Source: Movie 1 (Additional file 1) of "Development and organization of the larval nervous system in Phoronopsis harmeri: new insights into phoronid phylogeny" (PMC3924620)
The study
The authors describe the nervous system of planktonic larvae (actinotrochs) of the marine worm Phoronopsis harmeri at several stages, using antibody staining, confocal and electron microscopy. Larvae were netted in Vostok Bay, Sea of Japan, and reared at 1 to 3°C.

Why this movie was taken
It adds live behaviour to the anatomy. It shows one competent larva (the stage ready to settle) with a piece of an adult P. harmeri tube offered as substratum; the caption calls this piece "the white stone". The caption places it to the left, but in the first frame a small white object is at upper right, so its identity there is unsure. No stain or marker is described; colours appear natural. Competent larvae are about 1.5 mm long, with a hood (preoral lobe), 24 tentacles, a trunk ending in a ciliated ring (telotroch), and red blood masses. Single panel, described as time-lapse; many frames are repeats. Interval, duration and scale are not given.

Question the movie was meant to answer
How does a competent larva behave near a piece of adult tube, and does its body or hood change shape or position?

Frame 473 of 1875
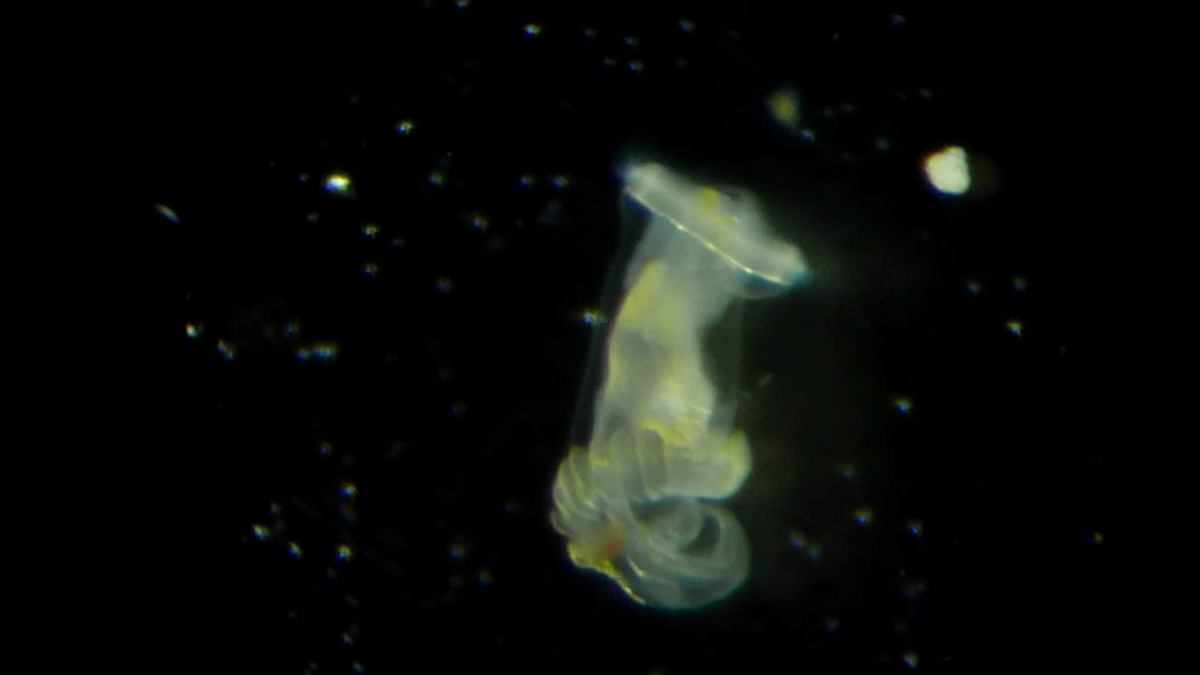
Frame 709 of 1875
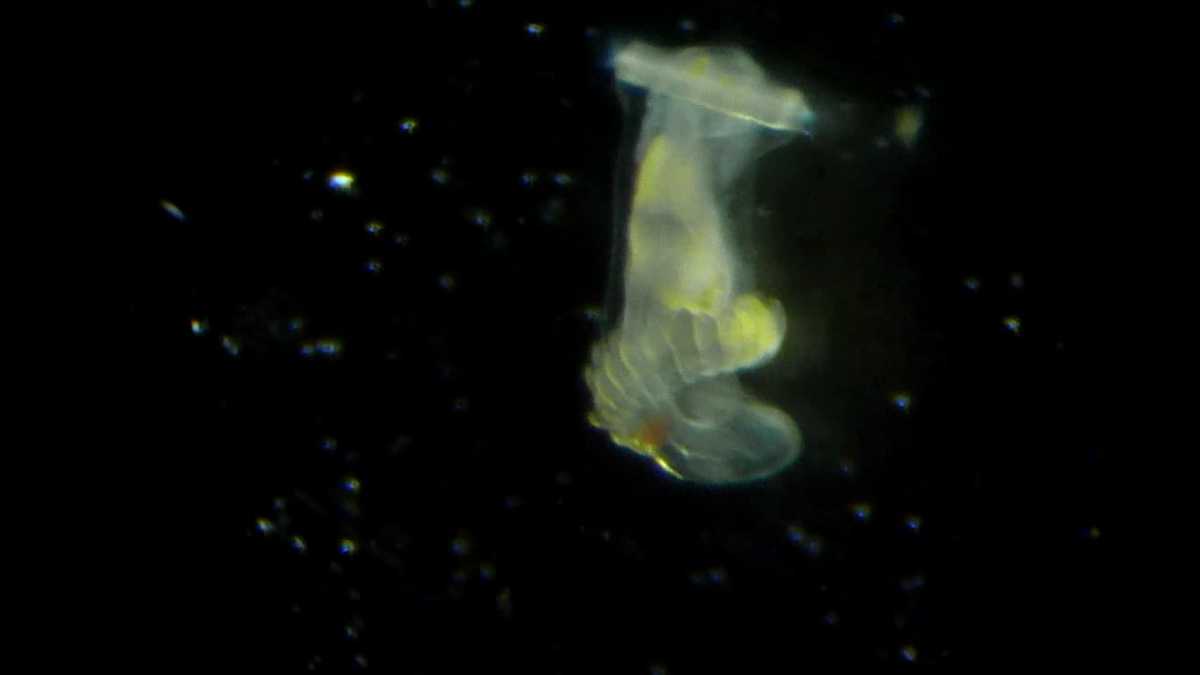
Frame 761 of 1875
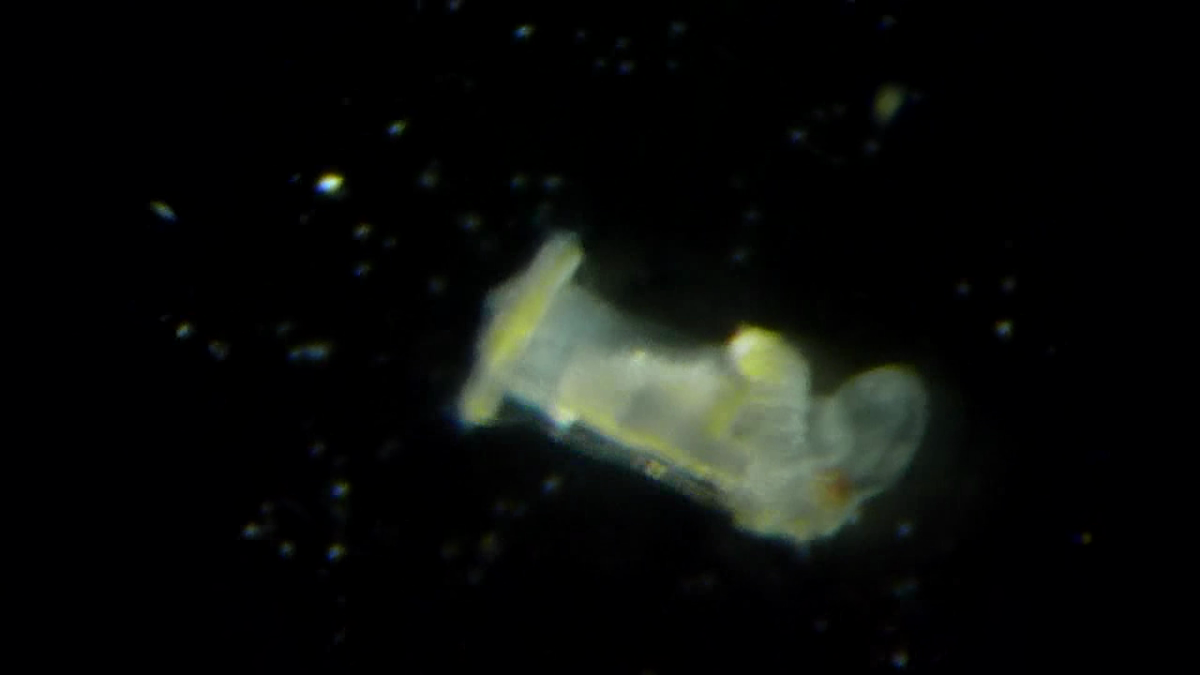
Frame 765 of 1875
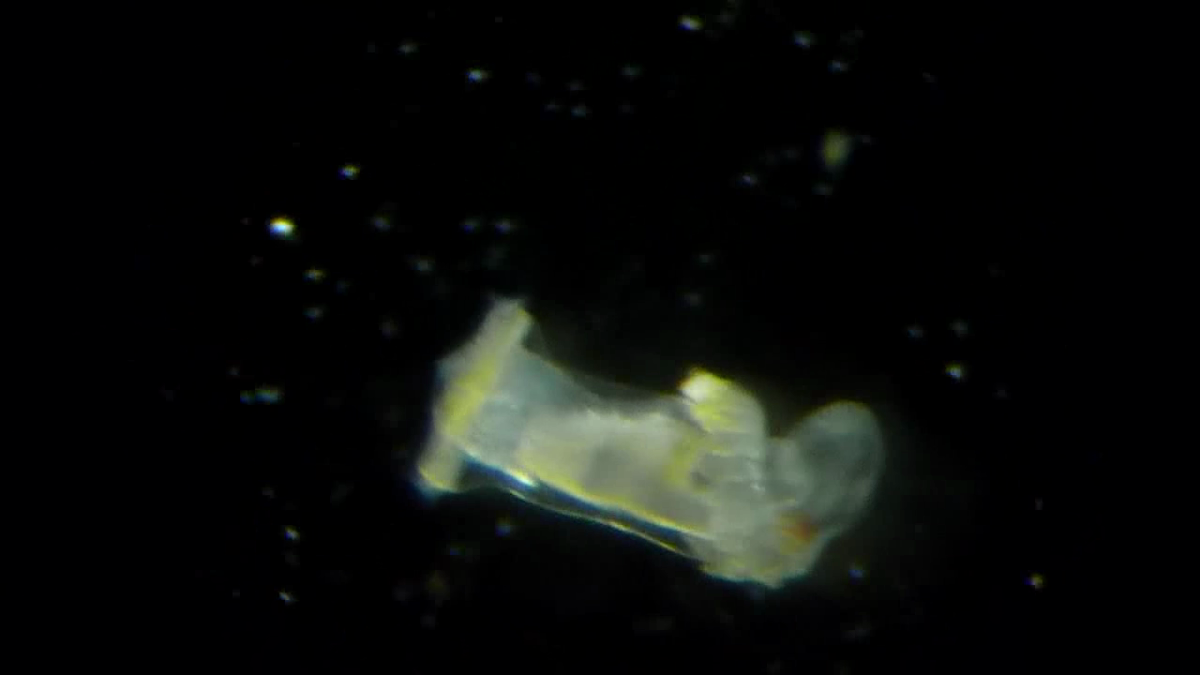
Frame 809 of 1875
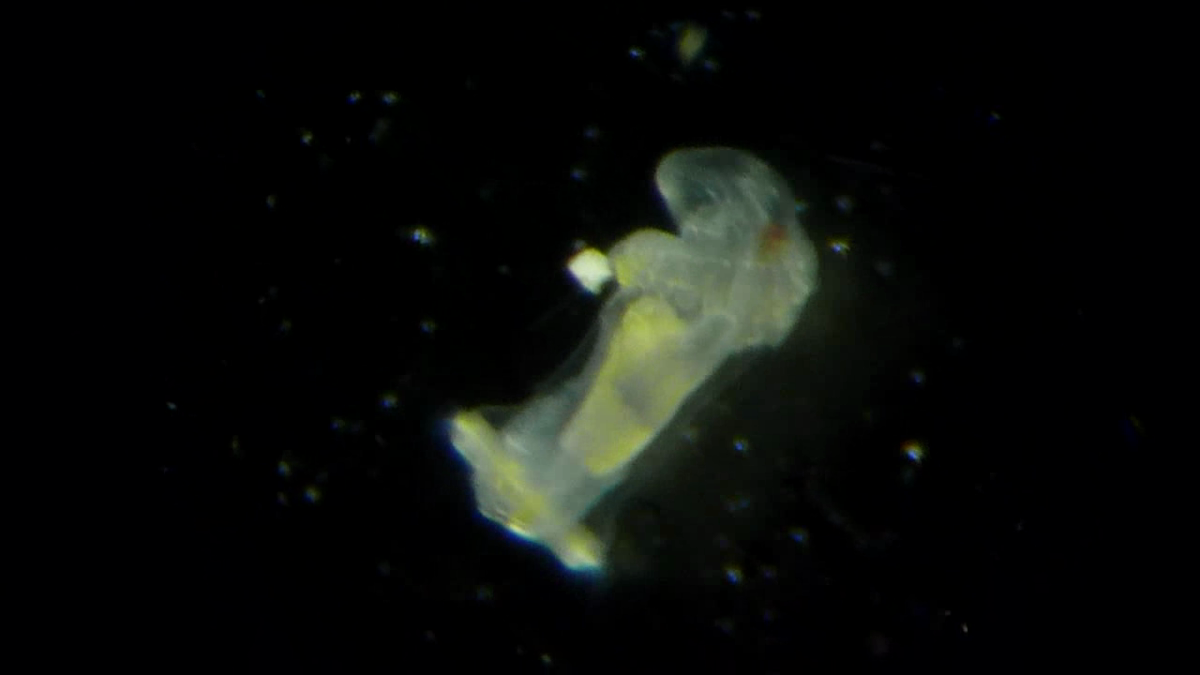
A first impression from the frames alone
A pale folded strand fills the ventral trunk space before the great contraction starts. In frames: the larva shows nearly the same side view, head down and telotroch up, at 473–482, 696–709 and 1231–1249. At 473–482 and 696–709 the ventral space is mostly clear behind a thin wall. At 1231–1249 a pale folded strand runs through it, while the trunk is still long and the ring flat; by 1284 it has become a compact mass. Known from other work: the metasomal sac lies here and everts at metamorphosis. Inference: the sac may shift, loosen or fill before the trunk retractors shorten the body, which would put an internal preparation step ahead of the visible contraction. Roll, or buckled ventral wall, could produce part of the look.

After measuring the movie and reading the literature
Body-forming sac shows as larva begins shortening
In one phoronid larva, a pale folded strand, most likely the pouch that becomes the adult body, comes into clear view beside the stomach just before the abrupt contraction of metamorphosis, while the larva is already slowly shortening.

A phoronid larva carries its future adult body inside out, as a pouch of ventral skin (the metasomal sac) beside the gut. At metamorphosis the larva contracts and the pouch is pushed out. The first reader saw a pale folded strand beside the stomach before the contraction and proposed that the sac prepares first.

First, what cannot be tested here: there is one larva, no stain, no second movie and no depth, so the strand's identity, the muscles involved and repeatability stay open.

The strand is real. The larva circles and gives repeated side views. A continuous pale strand, smooth and then creased, is seen in 1 of 6 comparable turns, the last, and in none of 5 before. Pale tissue is not new, though: a pale tent beside the telotroch is present earlier, and upper-trunk width barely changes. Near 90-100 degrees, lower-trunk pale width is 1-19 px in the earlier turns and about 29-35 px in the last. Compared with the three nearest turns, the stomach's ventral edge retreats by roughly 10-20 px, the outer edge less. Brightness hardly rises. So the strand is uncovered more than the space is filled.

One measurement goes against this. At 229-237 pale width is 27-31 px, more than the last turn at the same angles. By eye there is no full strand there, but pose clearly affects the measure, so roll stays a serious rival at about 22%. The better control is the turn just before: at equal angles the widths agree to within scatter until 1177, then part by +8 px at 1201 and +25 px at 1249.

Timing limits the interpretation. Against that same turn, length is 1-3% lower by 1177, which is within scatter, 3-4% lower at 1201, and 7-9% lower at 1249; rapid shortening starts near 1265. The strand therefore precedes the rapid contraction but not, as far as can be measured, all shortening. Which moved first between 1177 and 1200 is unresolved. No independent sac movement is needed: the sac is tied to the gut by a mesentery, so pulling on trunk and gut could uncover and crease it. That is inference.

Identity as the sac fits the source's scheme, the published description of a white ventral sac, and the strand's continuity with the later pale mass.

The source says only that the larva begins to metamorphose. PMC4618516 already captions a "first" and then a "strong" contraction. What is left is a rough time course of that opening step in one larva. Filming several larvae held in one side view would test it.

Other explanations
1. ROLL or tilt exposes an unchanged sac: about 22% as main cause, and a likely contributor. For: width varies with pose; turn 229-237 gives 27-31 px. Against: in turns two to four of the comparison the telotroch yellow spot brackets the last turn (0.55-0.58 and 0.44-0.49, against 0.44-0.52), and the previous turn matches to within scatter until 1177 before diverging. Limit: the spot cue is noisy in turn 229-249 (0.33-0.77), so it does not test roll there.
2. The sac swells, loosens or shifts by itself before the muscles act: about 10%. For: width rises and creases appear; the length drop is within scatter when width first departs (1181-1197). Against: brightness barely rises and length is never above the previous turn.
3. Buckled ventral body wall: about 8%. For: bright wall creases at 313-433 and 829-1125. Against: a thin outer wall line is seen outside the strand at 1229-1261.
4. Oesophagus, mesentery or vessel: about 5%. Against: it runs ventrally to the telotroch; a separate gap lies between stomach and tentacles.
5. Focus or lighting: under 3%.
(These overlap, so they need not sum to one.)

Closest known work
NEAREST: PMC4618516 (same species; passages opened in checks, its figures not viewable here). Metamorphosis begins with a great contraction that raises coelomic pressure and everts the sac. Captions: Fig. 3b "First contraction of larval muscles", 3c "Strong contraction: larval length decreases in twice", 3d start of eversion. Same: two-step contraction, sac colour and place. Left as new, at most: in 1 larva, a measured slow shortening with gut withdrawal and a creased sac before the fast step. Fig. 3b may already show it.
PMC3658900 (passages opened): contraction of hood depressors and trunk retractors, length falls two to three times, eversion about 3 min; its movie of metamorphosis was not available. Differs: no slow phase or internal sac change in the passages read.
PMC4026883 (passages opened): metamorphosis begins with eversion; nothing on the phase before.
Five phoronid searches gave nothing closer.

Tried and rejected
Ventral-strip brightness, the reader's proposed test, did not separate the turns cleanly. High-pass texture did not detect folding: 6.2-8.4 in the last turn against 7.4-8.6 before, i.e. no higher, mixed with the stomach edge. Pale width is pose-dependent: turn 229-237 reaches late values, so it is only trusted against pose-matched turns. Width in rows 195-230 is spoiled by tentacles and the white stone at 905-949. Telotroch-to-blood-mass distance fails around 1045-1137 where the red spot is lost. Upper-trunk width shows almost no change. A check returned nothing and was rerun as a check. An earlier claim that the yellow spot rules out roll in all strand-free turns was narrowed after a check.

